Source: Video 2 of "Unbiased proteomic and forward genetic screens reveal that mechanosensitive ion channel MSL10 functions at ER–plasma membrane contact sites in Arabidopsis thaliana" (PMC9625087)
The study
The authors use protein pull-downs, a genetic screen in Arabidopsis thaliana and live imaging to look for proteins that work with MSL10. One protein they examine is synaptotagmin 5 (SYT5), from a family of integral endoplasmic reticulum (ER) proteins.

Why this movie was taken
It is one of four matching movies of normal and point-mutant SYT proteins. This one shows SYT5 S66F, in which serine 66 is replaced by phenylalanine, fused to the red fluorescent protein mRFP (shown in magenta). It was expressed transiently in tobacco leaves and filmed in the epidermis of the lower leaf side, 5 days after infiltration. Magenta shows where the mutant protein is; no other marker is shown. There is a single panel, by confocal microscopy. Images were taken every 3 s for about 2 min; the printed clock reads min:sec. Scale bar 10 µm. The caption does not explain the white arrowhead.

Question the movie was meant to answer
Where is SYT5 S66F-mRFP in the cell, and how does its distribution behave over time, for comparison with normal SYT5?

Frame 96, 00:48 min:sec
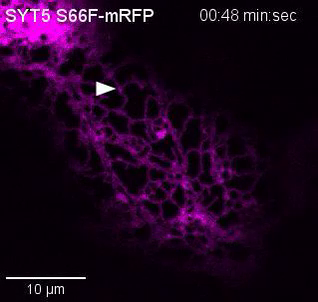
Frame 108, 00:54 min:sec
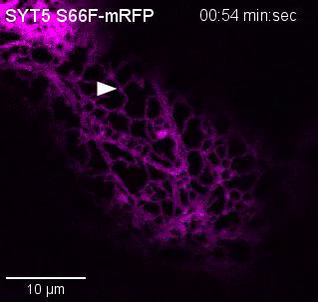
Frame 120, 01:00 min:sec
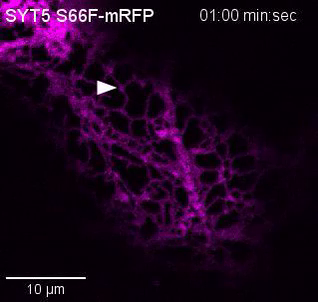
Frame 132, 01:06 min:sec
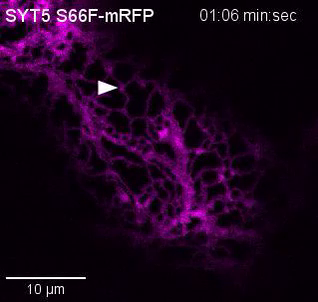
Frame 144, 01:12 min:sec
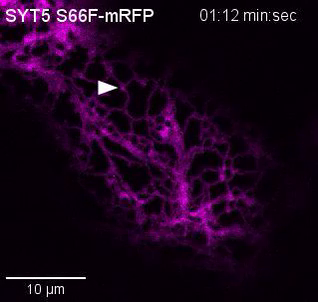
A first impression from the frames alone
A long-lived bright ER patch turns by about 90° without leaving its site, and stays turned after the trunk is gone. Seen: the patch is a short rod in one orientation until about 00:45. It tilts as the trunk forms beside it, and by 01:42 lies about perpendicular to its start. It still lies that way at 01:57, although the trunk has become thin tubules. Its small displacement resembles that of the arrowhead junction, so drift explains much of the translation but not the turn. Inference: a small ER sheet held at a point or small area could pivot under passing flow. It could instead be re-formed along a neighbouring actin track. Lasting reorientation argues against a purely elastic twist. A plasma membrane attachment is only a guess, because no contact-site marker is present.

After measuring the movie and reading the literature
A persistent ER patch changes direction in place
In one tobacco leaf cell, one bright patch of endoplasmic reticulum stayed at nearly the same place for two minutes while its long axis changed by about 90 degrees and its length shrank and regrew; what turned it was not tested.

The cause of this turn could not be tested: the movie has one marker, one focal plane and one scan each 3 s. One test that could be run came out against a simple driver. The patch axis did not follow the neighbouring strand from scan to scan (step correlations -0.07 to -0.50), and during the passing trunk the strand lay at 104-120° while the patch was mostly at 9-62°.

What was seen is one event, in one cell, in one of four movies. The endoplasmic reticulum of plant cells is a moving net with some places that stay put. One bright patch is present in all 40 real scans. Its long axis averages 178° up to 42 s, passes through oblique angles between 45 and 78 s, and averages 92° from 99 s; a second tracker gives a 90° turn. After correction for about 1 µm of drift it travelled about 0.65 µm. Control places in the mesh changed by no more than 21°, so the image itself did not rotate.

The patch was not a rigid rod. It had shortened from about 1.6 to 1.1 µm before it tilted, and was about 2 µm long at the end. Its angle went back and forth from 48 to 63 s. The trunk peaked at 63 s and was gone by 84-93 s, but the turn continued. The ring around the patch turned slightly the other way. These results count against a clean pivot under flow. Others count against replacement of one structure by another: about 11 consecutive oblique scans, unlike most synthetic cross-fades, a constant signal in the patch, and slow SYT5 recovery after bleaching in Arabidopsis. Template fits could not separate the two. I favour a persistent ER island reshaped in place (60%), with a deformable pivot second (25%). Anchoring to the plasma membrane is a guess.

In the sister movies none of 14 comparable patches turned more than 70°, a small sample that says nothing about the S66F mutation.

The paper states that puncta persist and tubules move, and does not mention orientation; Figure 7—figure supplement 1 and Author response image 1 do not show it. The nearest paper opened, PMC6395764, measures persistent nodes, local curl and ER passing over anchor points. Persistent nodes and cisternae, and SYT1 on stable spots, are known. What is left is one measured axis change, a modest new case of known ER behaviour; my search covered open papers only.

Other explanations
(1) Pivot of the same, deformable patch about a small anchor, with or without flow (about 25%). For: about 11 consecutive scans (48-78 s) are oblique; synthetic cross-fades pass oblique angles in 1-2 of 11 steps, though their time course is arbitrary; mask signal is constant; the small hole above-left moves 117°→135-150° in the same sense; in Arabidopsis SYT5-GFP recovers only about a third after 1 min of bleaching (read by eye), so a swap of most protein in under 1 min by exchange alone is less likely. That FRAP is normal SYT5 in another species. Against: length changes about twofold, angles go back and forth, the ring does not follow (turns oppositely), turn continues after the trunk, hole lost after about 78 s.
(2) Replacement of the first rod by a second (about 10%). For: mixture of early and late templates fits as well or better in most scans, but it has more freedom and its late template comes from the same data. Against: oblique scans, overlap, steady signal; rotation fits better at 57 s (0.83 v 0.67) and 63 s (0.82 v 0.74).
(3) Out-of-plane tilt or roll of a flat sheet (about 4%): one section, cannot be excluded.
(4) Stage rotation, drift, clipping or repeated frames (about 1%): against, checks.
An effect of S66F is a separate question: untestable from one event.

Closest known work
Nearest: PMC6395764 (opened passages), plant ER analysis with persistency mapping and local curl; notes persistent nodes 'that might transiently be associated with tubules or cisternae moving across the anchor points', and no clear curl signature linked to microscopic behaviour. What is left as new: only the tracked 90° axis change of one persistent patch.
PMC5216105 (opened passages): static nodes 0.1-0.3 µm2 and cisternae above 0.3 µm2; ER pulled and wrapped around static islands with tweezers. Same kind of structure; no spontaneous turn in passages read.
PMC4033215 (opened passages): persistent cisternae (more than 23 s) in tobacco leaf, myosin dependent; number and area, not orientation.
PMC5100027 (opened passages): SYT1 on stable spots of stationary ER tubules and cisternae; no turning.
PMC7337092 (opened passages): SYT1/SYT5 contact sites rearrange over hours with cytoskeleton dependence; another scale.
PMC6181054 (Ishikawa 2018): not available, so SYT1 contact sites on immobile tubules were not checked there.

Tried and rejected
Patch axis follows the adjacent strand: tested in a check and not supported scan by scan. Against cyclic time shifts, the true timing matched better than 38 of 39 shifts (nearest region), all 39 (ring) and 31 of 39 (right side), but both series drift slowly, so this is weak. The nearest-region angle also read 171-180° early, so that region may contain residual patch edge.
Rotation against cross-fade templates: undecided.
Polar correlation of the patch core: +45 to +69°, correlation as low as 0.29; the 5-12 and 7-14 px rings gave -27 and -48°, against a local rigid turn.
Loose patch search: many apparent turns from rounded or duplicate tracks; replaced by the strict search, which recovers the known patch.
Flow direction in the trunk: not measurable at 3 s.

